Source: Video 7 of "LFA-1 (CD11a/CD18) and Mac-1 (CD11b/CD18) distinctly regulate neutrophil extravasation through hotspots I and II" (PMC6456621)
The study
The authors use two-photon microscopy in living, anaesthetised mice to film neutrophils leaving blood vessels of the cremaster muscle during acute inflammation, and ask what route they take through the vessel wall and what the integrins LFA-1 and Mac-1 do on the way.

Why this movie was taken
It is part of the description of neutrophil behaviour at the vessel wall, without integrin sensors. The mouse is LysM-GFP, so neutrophils are green. The tissue was stimulated with the bacterial peptide fMLP. Red is the blood vessel label, probably Texas Red dextran injected into the blood; the paper does not state the dye for this movie, and in others it used an anti-CD31 antibody on endothelial cells. Yellow is green and red overlapping. The paper does not identify the separate red objects away from the large red area. Single panel. Stacks of 1 µm steps, 25–30 µm deep, were taken every 30 s; the printed clock runs from 0 to 30 min over 61 frames. Scale bar 10 µm.

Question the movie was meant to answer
How do individual neutrophils move and change shape at the vessel wall over time, and how do their positions and paths compare with one another?

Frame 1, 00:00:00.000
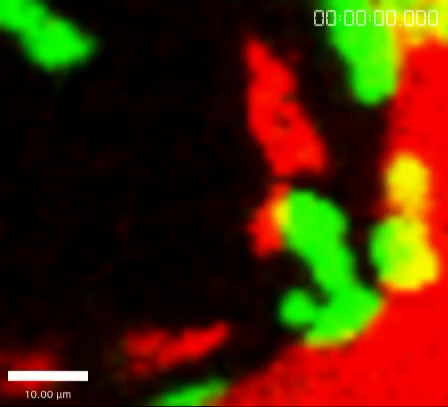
This is a venule in the cremaster muscle of a living mouse, where neutrophils, reported by LysM-driven GFP, are responding to the bacterial peptide fMLP. In inflamed venules generally, neutrophils roll, arrest through the integrins LFA-1 and Mac-1, crawl along the endothelium, squeeze through it, then pass the pericytes and basement membrane into the tissue. This movie carries no integrin sensor, so it tests only shape, position and path: whether neighbouring cells leave at the same place and take the same route.

Recruitment is already under way, with neutrophils at several apparent stages. Two rounded cells overlap the vessel label and are probably in the lumen or against the wall, though a cell above or below the vessel would look the same if the stack is projected. Others lie along the vessel margin. The most informative is an elongated neutrophil, about 20 µm long, with a broad base on the vessel edge, a narrower middle and a bulky end in the tissue. It may be finishing its exit, but two touching cells could give this outline, and a still frame gives no direction. One neutrophil lies well away from the vessel, presumably already emigrated. The separate vessel-label patches, one touching the elongated cell, could be capillaries, leaked dye or labelled perivascular cells.

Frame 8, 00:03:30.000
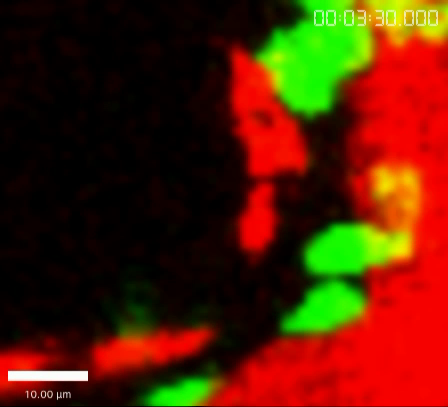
Neutrophils are leaving the venule one after another at neighbouring points, but not every advance holds. The elongated outline now looks like at least two touching cells: its outer body thins to a stalk, separates from the base by 2:00 and moves along the vessel-label patch at roughly 8 µm/min, while the base stays at the wall as a separate cell and becomes compact.

The neutrophil beside it, at first overlapping the vessel margin, pushes toward the same patch and meets the first cell by 1:00. At 2:30 it appears as a small outer body tethered to the wall by a thin process. By 3:00 the outer end has gone and the cell is gathered at the wall, most simply a retraction. Actomyosin contraction against a rear still held by integrins could do this, though cell overlap leaves some ambiguity.

Rounded or streaked cells overlapping the vessel label in single frames are probably travelling in the lumen.

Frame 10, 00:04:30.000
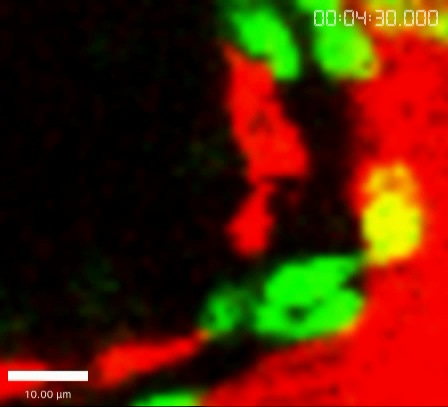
A neutrophil pushes its body out of the venule while its rear stays attached at the wall. At 3:30 its body is already outside while a broad rear overlaps the vessel label. By 4:00 that rear narrows at the vessel margin, and by 4:30 it is a taper still joined to the vessel-overlapping signal. It crosses the margin within about 2 µm of where the process withdrawn at 3:00 had crossed, so the cell is probably using an opening it had already probed. The body advances about 6 µm in the minute and presses against the neutrophil below, which spreads outward beside it. Probably actin pushes the front while myosin contraction pulls against a rear held by integrins, though this movie cannot show them.

The signal overlapping the vessel label right behind that taper brightens where only a weaker one lay before. It may be another neutrophil waiting at the same exit point, but one captured in passing would look the same.

Farther along the outer wall, a dim neutrophil brightens near the pair, perhaps moving in from another depth. Near the upper patch, the merged mass resolves into two cells, one along the patch and one still at the wall.

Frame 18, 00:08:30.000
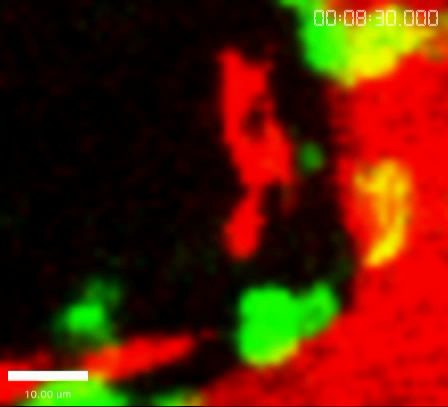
The exiting neutrophil is still tethered to the venule long after its body is outside. By 5:30–6:00 the taper has stretched into a thin process, 1–2 µm wide, running to the wall exactly where the vessel-overlapping signal comes to a point. The process thins at 6:30–7:00, strengthens again at 7:30 and cannot be followed at 8:30, so it may have broken or only left the imaged depth. The crossing point stays fixed at the wall, opposite the patch's lower end. In other inflamed tissue, the uropod, the adhesive rear, stays trapped at the vessel wall and lengthens until integrin closure lets it detach (PMC10431918). That probably applies here.

The overlapping signal dims after 4:30 but persists for four minutes. It may be the trapped rear or a second neutrophil at the same exit point. A faint signal beside the process at 6:30–7:30 could be a further extension or cell slightly out of focus.

The body outside does not run off, but stays compact beside its neighbour. An interstitial neutrophil, by contrast, heads away at roughly 6 µm/min. Near the upper patch, the wall neutrophil extends and withdraws a process, then another gathers beside it.

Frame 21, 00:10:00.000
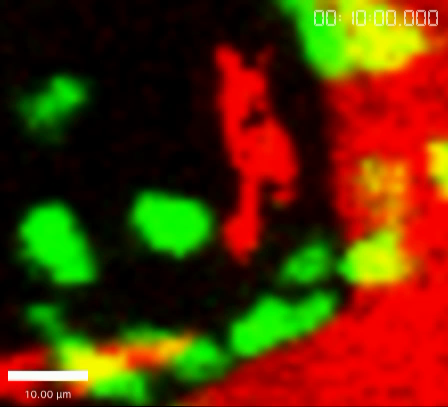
The early tether is back and a neutrophil then sits in the same exit point, which suggests that neighbours share a route. At 9:00 a bright, rounded body overlaps the vessel label, and a process runs through the earlier crossing point to the neutrophil pair outside, so the gap at 8:30 was not a final release. By 9:30 that link is gone and a compact neutrophil straddles the vessel margin at the same spot, lying mostly over the vessel label and tapering toward the tissue by 10:00. The two bodies may not be one cell: the jump is about 12 µm in 30 s, fast for crawling, and the weak signal stays behind. That signal may still be a trapped rear.

Just outside this point a dim neutrophil appears at 9:00–9:30 and strengthens by 10:00, its edge facing the straddling cell. It may have come through beside it, or risen from another depth.

The pair stretches along the outer wall, then partly draws back and stays there, probably because adhesion or the pericyte and basement-membrane layer holds the cells close.

Several tissue neutrophils brighten almost in place, some at spots already faintly labelled. They probably come from another depth, or the tissue shifted axially, so their sudden number does not measure new exits.

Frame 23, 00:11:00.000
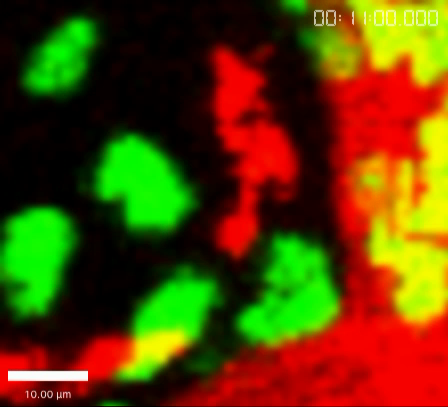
The neutrophil at the shared exit point backs away instead of leaving, so not every cell that reaches this site completes an exit there. Its taper is off the vessel margin by 10:30, and by 11:00 bright signal lies about 6 µm deeper over the vessel label. It may have abandoned the site and resumed crawling, or detached. Its fate is unclear because a large mass, probably several luminal neutrophils, now surrounds it; the mass has straight edges, which suggest movement during the scan.

Outside, the neutrophil pair still hugs the wall. The dim neighbour beside the exit brightens and broadens against it, adding about 45 µm² to their joint outline by 11:00. It is either rising into the imaged depth or coming out through the same point above or below the visible margin. A tissue neutrophil moves about 5 µm further from the venule and its edge becomes notched, probably as actin drives competing protrusions while the cell steers.

By the lower vessel-label strip, a neutrophil lies on the venule side at 10:30, and one spans the strip toward the tissue at 11:00. It could be one cell crossing, but about 12 µm in 30 s favours another cell or depth.

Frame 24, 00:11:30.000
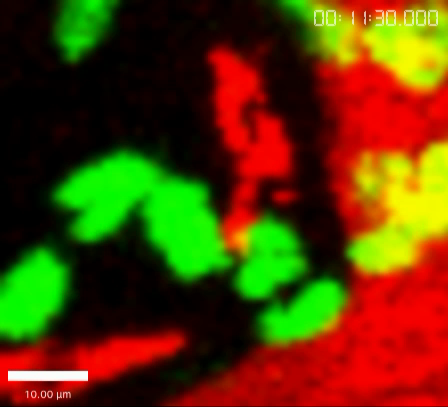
The neutrophils now disperse outside the venule. The cell that brightened beside the exit point separates from the wall group and meets the tip of the vessel-label patch, having moved about 5 µm in the last minute. The group hugging the wall stays there, flattened, at about the size of one cell, so neighbours leave the perivascular space at different times.

The notched tissue neutrophil shifts about 4 µm farther from the venule and its notch deepens into two outward lobes. This supports competing actin-driven fronts; which one wins is not yet visible.

The neutrophil spanning the lower strip is gone from there, and one appears about 12 µm farther into the tissue, where its tip had pointed. Two successive steps in one direction make a single fast cell crossing over or through the strip more plausible, though about 24 µm/min is fast and a depth change remains possible.

In the lumen, a rounded neutrophil reaches the vessel margin near the shared exit point; it could be the one that backed away, but nothing shows it crossing.

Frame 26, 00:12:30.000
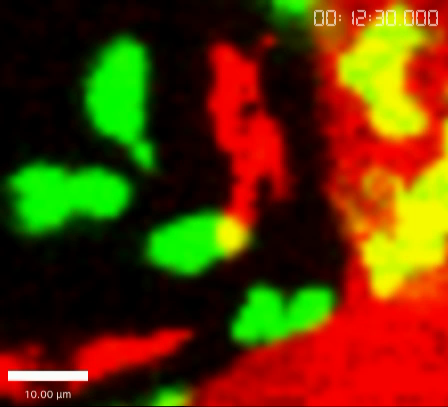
The neutrophils that have left the venule migrate outward at different speeds, so being near each other outside it does not commit them to one path. The cell nearest the notched neutrophil turns sharply: at 12:00 it stretches out a front past its neighbour, and by 12:30 it has covered about 18 µm in a minute and trails a thin tail. That polarity, with a broad front and narrow rear, probably reflects actin pushing ahead while myosin retracts the uropod. The notched cell's two lobes merge into one broad front by 12:00; it then moves on about 5 µm and develops a waist, so neither lobe simply won.

The cell at the tip of the vessel-label patch passes it, advancing about 9 µm in the minute, its rear still overlapping the patch. The wall neutrophil stays behind, flattened and then cleft, though two cells could look the same.

A luminal neutrophil bulges past the vessel margin at the shared exit point at 12:00, but signal there retreats by 12:30, probably another failed exit.

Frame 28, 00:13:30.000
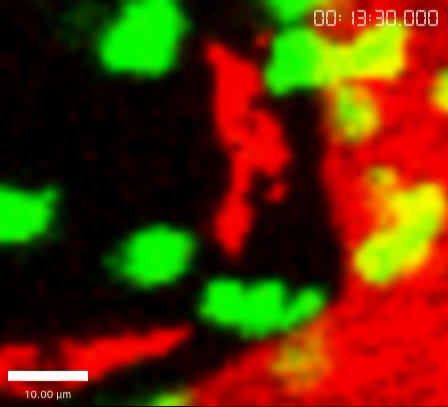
A neutrophil near the upper patch now appears to be crossing the venule wall. At 13:00 only a small tip projects past the vessel margin; by 13:30 a bulky body lies about 7 µm outside, joined through a narrower region to a part still overlapping the vessel label. This dumbbell shape fits a cell squeezing through a tight opening, probably with actin driving the front and the stiff nucleus limiting passage. The neighbour already outside could have moved into that outline, so the rear must follow before I call it an exit.

Beyond the venule, the cell that passed the patch tip moves in two steps: its front advances about 4 µm while a thin rear stays at the patch tip, then the rear pulls in about 6 µm and the cell rounds up. Probably adhesion holds the rear until myosin contraction frees it. The notched cell and its former neighbour head off in different directions, while the wall neutrophil remains at the wall, spreading along it.

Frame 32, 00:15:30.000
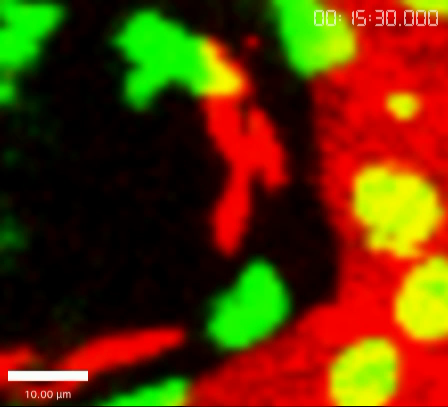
The neutrophil squeezing out near the upper patch has most likely completed its exit and moved straight on into the tissue. At 14:00 its body is rounded outside, with only a small rear tip apparently still overlapping the vessel label. It then crosses the vessel-label patch, branches into several protrusions by 15:00, and by 15:30 lies mostly on the far side with two outward lobes. It averages roughly 10 µm/min, without the long tethered pause of the earlier cell. Probably competing actin-driven fronts feel for openings while the rear is pulled through. A second neutrophil straddles the venule margin behind it, so some ambiguity remains about which cell supplied the rear.

The neutrophil at the lower wall draws its lobes into one compact body of about 70 µm², favouring a single cell over two. The cell that had passed the patch tip fades nearly in place, probably leaving the imaged depth.

In the vessel, a tip pokes past the margin at and just below the shared exit point at 14:00 and is gone by 14:30, another unsustained probe. Rounded neutrophils then appear over the vessel label, suggesting continued supply.

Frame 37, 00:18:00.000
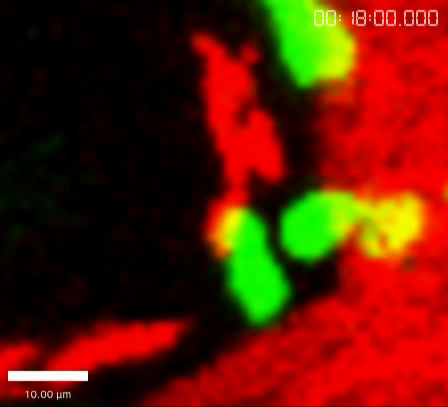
A neutrophil is probably crossing the venule wall opposite the patch's lower end. Its leading body reaches the margin by 16:30, bulges about 3 µm out by 17:30 and about 7 µm by 18:00, while a part joined to it stays over the vessel label. This slow start and quick swelling would suit actin opening a gap before the stiff nucleus and cytoplasm push through. However, the constriction was already present when both parts overlapped the lumen, so two neutrophils in a line remain possible.

Outside, the wall neutrophil finally leaves its resting place: it bends, extends a front to the patch by 17:00, then draws in its rear and overlaps the patch by 18:00. An earlier neutrophil also met this patch, suggesting a shared guide, though not an identical path.

The upper margin neutrophil broadens over the vessel label without leaving. The recently emigrated cell exits the field, and the tissue beyond the patch empties. Several rounded luminal cells vanish by 16:00, fitting loose, passing cells.

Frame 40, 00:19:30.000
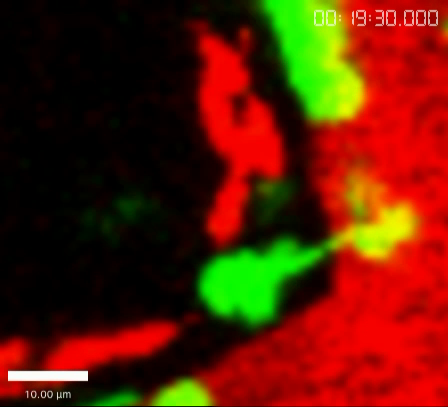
The emerging neutrophil leaves through the same point as the cell that was tethered before 9:00, so this is a shared exit. It has pushed most of its outer body into the tissue but remains tied to the venule. Its body stretches along the outer wall to its neighbour by 18:30. The two then merge into one outline, and by 19:30 a process about 8 µm long tapers from that mass through the vessel margin to the vessel-overlapping signal. The process crosses within about 1 µm of the early tether's crossing when located against the vessel-label strip. This repeats the earlier tethered exit. Probably integrins hold the rear while the actin-driven front pulls away, and the narrow crossing may mark a lasting opening in the wall. The luminal part stays put and shrinks little, so a second neutrophil in line remains possible.

The wall neutrophil gives up its overlap with the patch as the emerging cell arrives. The joint outline then falls from about 130 to 100 µm², so one cell probably lies partly over the other or has begun to leave the imaged depth.

The upper neutrophil, half overlapping the vessel label, extends about 4 µm along the wall, mostly after 19:00, rather than outward. Two neutrophils appear at the lower field edge, by travel or depth change.

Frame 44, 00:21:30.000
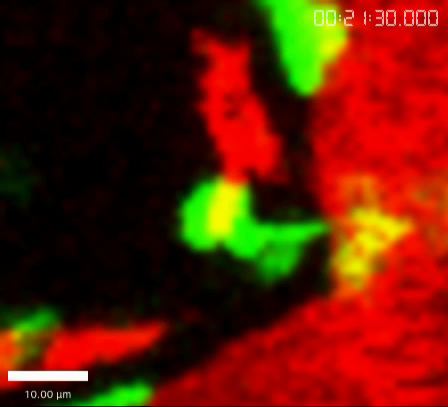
The emerging neutrophil is still held at the shared exit point while the outer mass swings around that anchor. The mass first shifts along the wall, stretching the process thin at 20:00. It then climbs to the vessel-label patch, moving about 10 µm in 90 s and overlapping the patch by 21:00, while the process still meets the vessel margin at nearly the same place. A fixed attachment with a mobile front suggests actin-driven exploration against an adhesive rear, as in the earlier tethered exit.

No second body stays at the wall when the mass leaves it, and its outline is close to that of one neutrophil with a tail. The former wall neutrophil is therefore unaccounted for: it may have slipped to another depth, where a dim lobe lies beside the process, or be hidden within the mass.

By 21:30 the process narrows to about 1 µm at the margin. The vessel-overlapping signal does not drain into the body but spreads along the inner margin, which favours a second neutrophil there.

The upper neutrophil withdraws its extension along the wall. Its vessel overlap shrinks, then partly returns, so it has not clearly exited.

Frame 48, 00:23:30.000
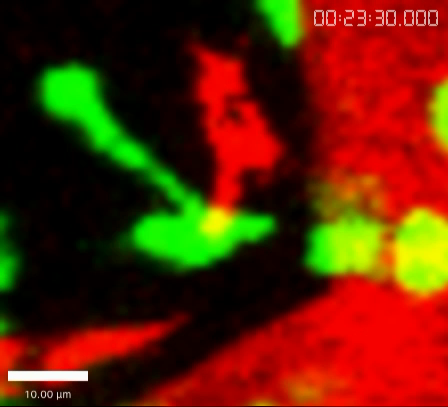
A further neutrophil comes out of the venule at the spot where its predecessor is still tethered, the clearest sign so far of a shared exit, already used by the cell tethered there before 9:00. The first body pulls away past the vessel-label patch at about 11 µm/min, while its process still reaches the margin at 22:00. By 22:30 a bulky body has emerged where that process ended. It lies almost wholly outside by 23:00, narrowing to a rear still over the vessel label, and by 23:30 its pointed rear is clear of the wall. This supports the 21:30 reading of a second cell in line.

The first cell is now more than 20 µm long, about 16 µm of it a tail running to the follower near the patch, probably because its integrin-held rear resists myosin contraction. The earlier neutrophils may have left an opened gap or attractant, but the movie cannot tell.

Another neutrophil already straddles the margin there, with a rounded one behind it. The upper neutrophil loses its vessel overlap and shrinks along the wall toward the field edge; its exit remains unproven.

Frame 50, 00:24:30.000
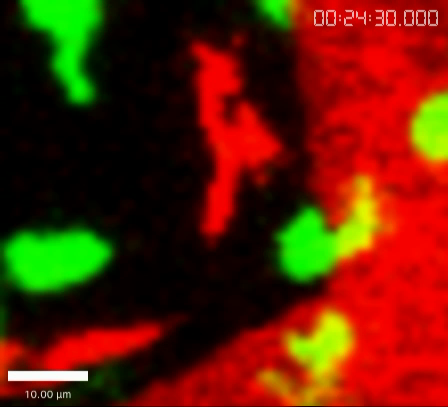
A third neutrophil now squeezes out of the venule at the spot the previous two used, strengthening the case for a shared exit. Its outer body swells and pushes about 3 µm out by 24:00 and 1 µm more by 24:30, while the part over the vessel label thins to a curved tail behind a neck. The neck probably marks a narrow opening, but an adjacent luminal cell could supply that inner part.

The two earlier cells separate cleanly, confirming they are distinct, and diverge: the first heads roughly parallel to the vessel, the second straight away at about 16 µm/min, so sharing an exit does not set a common route. The first cell's tail tip jumps about 11 µm by 24:00 while its body advances roughly half that, so the tail shortens. The second's pointed rear also catches up with its body. Probably adhesion gave way and myosin contraction drew the uropods in.

In the lumen, the rounded cell behind the exit is gone by 24:00, while a lobed neutrophil brightens near the lower margin, perhaps changing depth.

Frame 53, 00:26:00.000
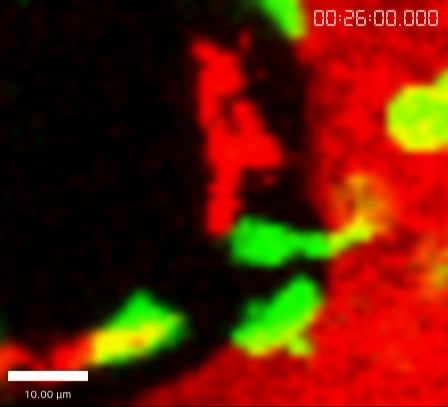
The third neutrophil keeps pulling out through the shared exit, while another leaves by a new spot roughly 10 µm along the wall, so the shared exit is not the only way out. The third cell's front advances steadily, about 6 µm in 90 s, but its rear stays over the vessel label. The neck thins sharply at 25:30, then thickens by 26:00, perhaps as trailing cytoplasm or a nuclear lobe passes through the opening. The dim, rounded luminal signal may be its held rear or another cell.

The lobed luminal neutrophil reaches the lower margin by 25:00. It is half outside by 25:30, and by 26:00 lies mostly along the outer wall with only a small rear peg left. That is a fast exit, unless the luminal part was a second cell.

At the lower vessel-label strip, a neutrophil appears on the venule side, overlaps the strip, then emerges tissue-side. These intermediate positions support single-cell crossing, over or through it. The two earlier emigrants leave the field separately.

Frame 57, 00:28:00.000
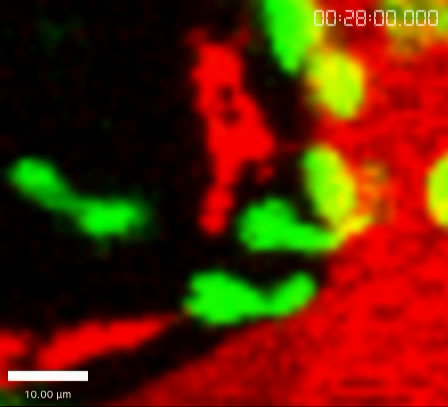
The third neutrophil is still held at the shared exit while the lower one frees itself, so rear release probably takes longer than pushing out the body, at least in these cells. The third cell's front gains about 2 µm by 27:00, then draws back about 3 µm by 28:00, while its neck and curved tail stay fixed over the vessel label. Probably integrins anchor the rear and contraction pulls the body back.

The lower neutrophil keeps its inner peg until 27:00 and loses it by 27:30. It then extends outward to the strip tip, a narrower part still against the wall; two touching cells remain possible.

The neutrophil at the lower strip clears it, forming two front lobes and a pointed rear at 27:30. By 28:00 it is stretched to about 18 µm with a thin waist, suggesting one actin-driven front outran the other.

Another neutrophil appears at the margin beside the third cell's neck, perhaps a next user of that exit. The upper one extends about 4 µm along the wall.

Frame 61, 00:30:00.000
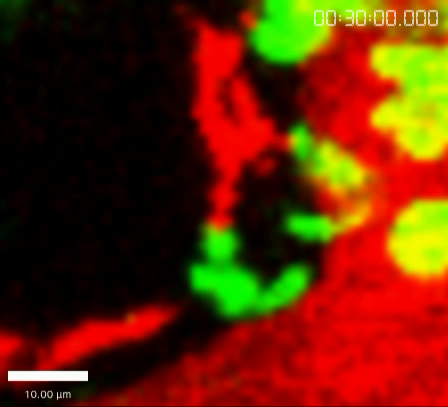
The third neutrophil has not completed its exit when the movie ends; it gives ground instead. Reaching the shared exit therefore does not ensure passage, although earlier cells, including the one tethered there before 9:00, did get out. Its outer body draws back about 6 µm to a short stub, while its curved rear stays over the vessel label. The neighbour joins it in a V at 28:30–29:00, and signal over the vessel grows at 29:30 as the stub shrinks. Contraction may be pulling cytoplasm inward, or these may be two arms of one cell, which would weaken the "next user" reading. Depth change could also contribute.

The lower neutrophil searches before leaving the wall. It extends about 4 µm to overlap the lower strip by 29:00, withdraws by 29:30 and swings toward the vessel-label patch, touching its tip with a narrow process at 30:00. Its inner part stays at the wall, probably integrin-anchored while actin redirects the front.

The stretched tissue neutrophil bends, then vanishes by 29:00, probably out of the imaged depth. Rounded neutrophils crowd the vessel at 30:00, so supply continues.

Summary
Neutrophils leave the bloodstream by adhering to the endothelium, pushing an actin-driven front through it, passing pericytes and basement membrane, then freeing the rear; this sequence is known from other work. Here, several neutrophils leave a vessel, probably a venule, while rounded cells keep appearing in it (15:30, 30:00). One point in its wall, opposite a vessel-label patch, is used again and again. An early cell had its body outside by 3:30 but stayed linked through this point until about 9:00. From 16:30 a second cell emerged nearby and was tethered through the same point by 19:00; a third followed there at 22:30–23:30, and the two diverged. A fourth pushed out from 24:00 but had drawn back to a stub by 30:00. Other cells protruded briefly there (9:30, 12:00, 14:00). Away from it, one neutrophil probably exited near the upper patch (13:30–14:00) and another lower down (25:30–27:30). Integrin-held rears and myosin contraction probably explain the tethers and retractions, though neither was labelled.

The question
Largely answered for position and shape. Individual neutrophils bulge outside while a rear overlaps the vessel, thin into tethers 1–2 µm wide and then round up, branch or stretch as they move. Outside the vessel, speeds range from near rest to roughly 18 µm/min or more. Exit positions converge: after allowing for tissue drift, the early tether, the 19:00 tether and the 25:30–27:30 neck cross the wall within about 1–2 µm of each other. Use of the site is not exclusive, and paths afterwards do not converge: the early cell lingered by the wall, the next two diverged (23:30–24:30), and others used different spots. The movie cannot show whether cells pass between or through endothelial cells, and overlapping cells, 30 s gaps and uncertain depth leave several identities open.

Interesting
1. The reused exit lies 4–8 µm from the patch, which several emigrants contact. In TNF-inflamed cremaster, about 70% of hotspots where neutrophils cross the pericyte layer lay within 10 µm of a perivascular mast cell (PMC9672103), and pericyte gaps and sparse basement membrane favour exit (PMC3448630). Reuse is convincing; the patch's identity and role are guesses. Test: label mast cells, macrophages, pericytes, junctions and basement membrane, and compare exits with randomized positions.

2. Neutrophil signal overlaps the vessel just inside this exit in every frame, whether or not a cell is visibly leaving. It could be cells queuing, a rear left in the wall, or one neutrophil held there throughout. Its persistence is clear; its identity is not, because bright cells cover it at times (15:00–18:00). Test: photoconvert it and follow it.

3. Rear release may limit exit time: the early tether lasted over five minutes, and a later tail reached about 16 µm at 23:30. Uropods trapped at the wall until integrins close are known elsewhere (PMC10431918). Test: acute LFA-1, Mac-1 or myosin inhibition.

4. Exit may be reversible after the body protrudes: bodies draw back at 2:30–3:00 and 28:00–30:00. Confidence is moderate, as depth changes or neighbours could mimic retreat. Test: faster volumetric imaging with a nuclear label.

